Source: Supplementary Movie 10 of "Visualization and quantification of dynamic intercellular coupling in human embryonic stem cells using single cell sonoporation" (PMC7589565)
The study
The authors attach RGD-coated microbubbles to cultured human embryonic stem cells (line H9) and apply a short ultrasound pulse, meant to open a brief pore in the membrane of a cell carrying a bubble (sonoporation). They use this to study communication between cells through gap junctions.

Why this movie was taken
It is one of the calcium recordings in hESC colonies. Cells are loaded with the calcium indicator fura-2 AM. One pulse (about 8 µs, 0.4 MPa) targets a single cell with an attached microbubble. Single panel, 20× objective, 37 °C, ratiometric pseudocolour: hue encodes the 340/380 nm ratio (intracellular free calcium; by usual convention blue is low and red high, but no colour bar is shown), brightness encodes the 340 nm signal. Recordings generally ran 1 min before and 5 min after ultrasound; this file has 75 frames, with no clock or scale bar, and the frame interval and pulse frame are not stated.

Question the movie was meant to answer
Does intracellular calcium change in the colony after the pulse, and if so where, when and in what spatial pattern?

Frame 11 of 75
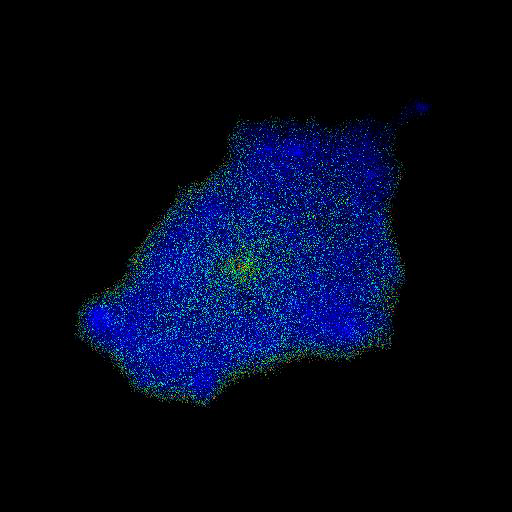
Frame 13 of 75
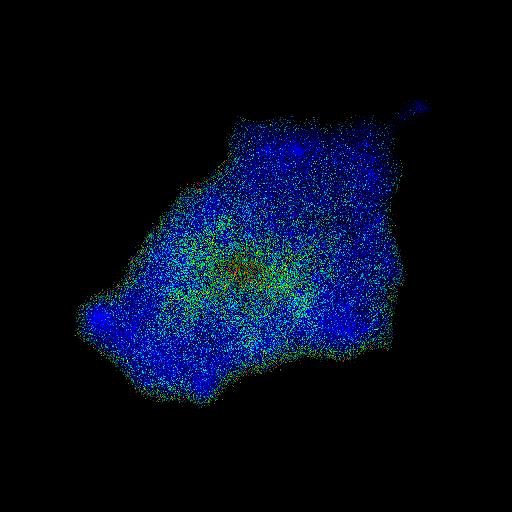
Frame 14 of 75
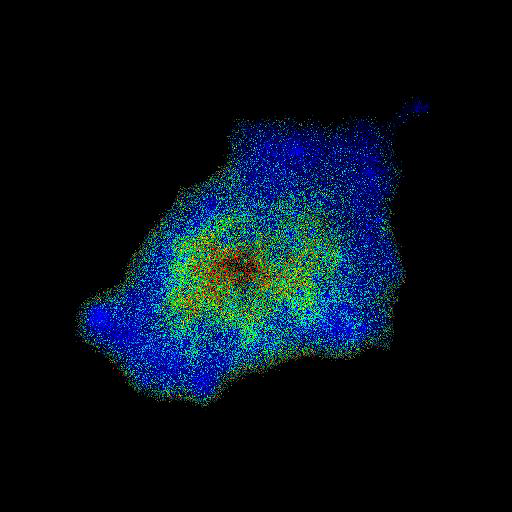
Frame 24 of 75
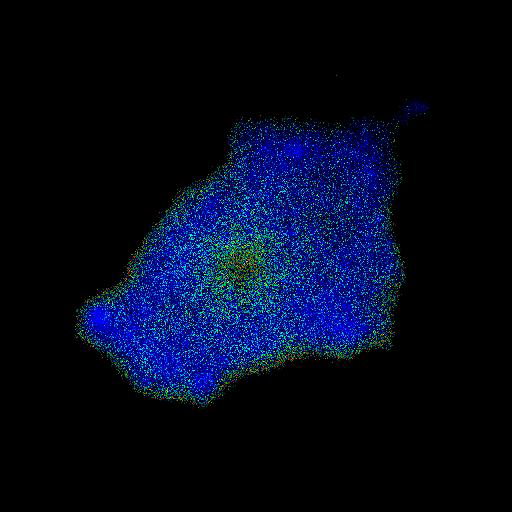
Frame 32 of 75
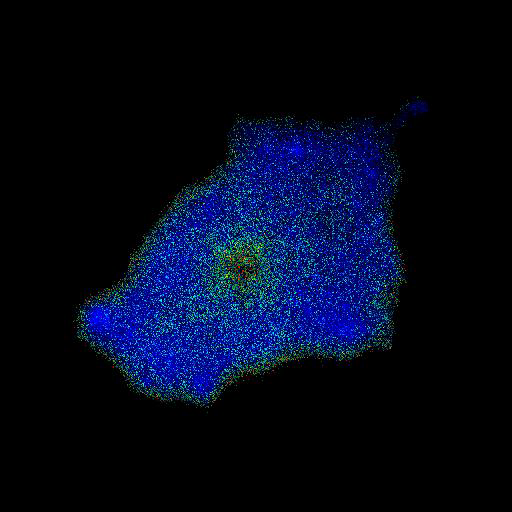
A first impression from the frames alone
Dye leaves the target site in two separated steps, with a pause while calcium falls. Frames: the core darkens abruptly over frames 11-15. The loss then pauses while the ratio falls back to a plateau. It resumes after about frame 30 and is fastest over frames 42-52, and the remaining colony dims only slightly. Known: membrane pores can reseal by calcium-dependent repair, and lost fura-2 is not replaced unless coupled cells supply it. Inference: partial resealing followed by late failure, or brief dye refilling from neighbours that ended as junctions closed. The delayed failure would matter for sonoporation, because a cell scored as resealed early could still die minutes later.

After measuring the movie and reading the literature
Wounded stem cell dims, slows, then darkens further
In one recording, the spot hit by the ultrasound pulse dimmed within a few frames, held nearly steady for about 15 frames, then darkened further from the centre outward; whether the dye truly stopped leaving in between is not settled.

What cannot be settled comes first. The movie shows one target, with brightness from 340 nm only, so the amount of dye is not measured. The pattern is seen in this one site and in 0 of 4 other movies measured.

Three things are visible. The bubble site dims quickly, to about two thirds of its starting brightness in the central 10 pixels. It then stays near 0.62-0.67 until about frame 29. It later sinks to 0.36 and finally 0.27. The field does not drift and no frames repeat.

The pause is softer than the first reader thought. The simulated display under-reads brightness most when the ratio is highest. As the ratio falls, that error shrinks, so a flat display probably hides a fall of about 10% in true 340 nm signal. Falling calcium could explain such a fall without dye loss. At 8 pixels the slope in the pause barely differs from that of frames 28-40, and the innermost 5 pixels never stop dimming.

The late acceleration is real at the centre but small. At 10 pixels none of 30 control discs matches it with free breakpoints; at 15 pixels 6 of 30 do. The loss seems to move outward, centre first and the outer rings about 10-20 frames later. I did not test this order against noise or blur.

Early resealing is not supported. The centre's ratio index stays near 0.35, against 0.06 before the pulse, and brightness-matched colony edges read only 0.08-0.16. So calcium would not have scored this cell as recovered. A high ratio is not proof of an open leak either, because the S7 target keeps one without losing brightness. Near rings show a slow second ratio rise, but the paper's own wave cell in Fig. 9E, farther out, stays at baseline.

The other targets behave differently: one fast loss in S9, continuous loss in S8, smooth decay in S6, none in S7. Parts of the S8 and S9 regions brighten again, so local recovery happens, cause unknown.

Fig. 9A displays the dark centre at 300 s; I found no time course for it in the text passages or supplement captions. Late failure after apparent resealing is known over hours in leukaemia cells.

Best reading: one badly wounded cell leaking at a varying rate. Repair, refill, retraction and a continuous decline distorted by the display all remain open. Interest is low to modest.

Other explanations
1) Partial resealing, then discrete late failure (first reader), about 10%. For: four half-cores share a steep f41-52 slope, -1.2 to -1.3 %/frame, and r<10 beats 30 of 30 controls. Against: ratio never returns to baseline, rings appear staggered, r<15 not significant.
2) Refill from neighbours, then loss of coupling, about 10%. For: brightness holds while calcium falls; local brightness recovery exists in S8 and S9. Against: no influx seen, display bias helps make the flat interval, nothing reports junction closure.
3) Shape or focus change, retraction or detachment, about 15%. For: the dark area widens. Against: no outline drift. Local focus unmeasured; the 300 s brightfield is too coarse.
4) One continuous decline made to look stepped by display bias and noise, about 12%. For: points a-d under PAUSE, line fits at r>=15. Against: r<10 acceleration.
Remaining probability: other causes.

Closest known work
Nearest opened: PMC7933147 (passages). Same: sonoporated cells taken as resealed and viable can later fail. Differs: HL-60 suspension, hours, flow cytometry. Left as new: only a minutes-scale brightness time course at one target in a coupled colony, mechanism untested.
PMC7589565 (source, passages and Fig. 9): dark centre displayed, kinetics not described in what I read. PMC12111609 (passages): ATP release peaks within seconds and has similar time course in dead and sonoporated cells; no late second loss in those passages. PMC7823641 (passages): calcium-linked rapid death, population assays. PMC5769656 (abstract opening only): calcium signalling in neighbours of wounded cells.

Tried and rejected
Sharp, site-wide second step: not supported beyond about 10 px. Hue bias as the cause of the late loss: rejected by simulation, but the same simulation weakens the pause. Drift or repeated frames: rejected. Low signal as the whole cause of the red centre: rejected by matched edges. Bleaching or lamp change: far field dims only about 5%. Repeat in S6-S9: not found. Failed and unused: focus measure, first S9 region search. Not run: control test of ring order, S11 brightness trace.

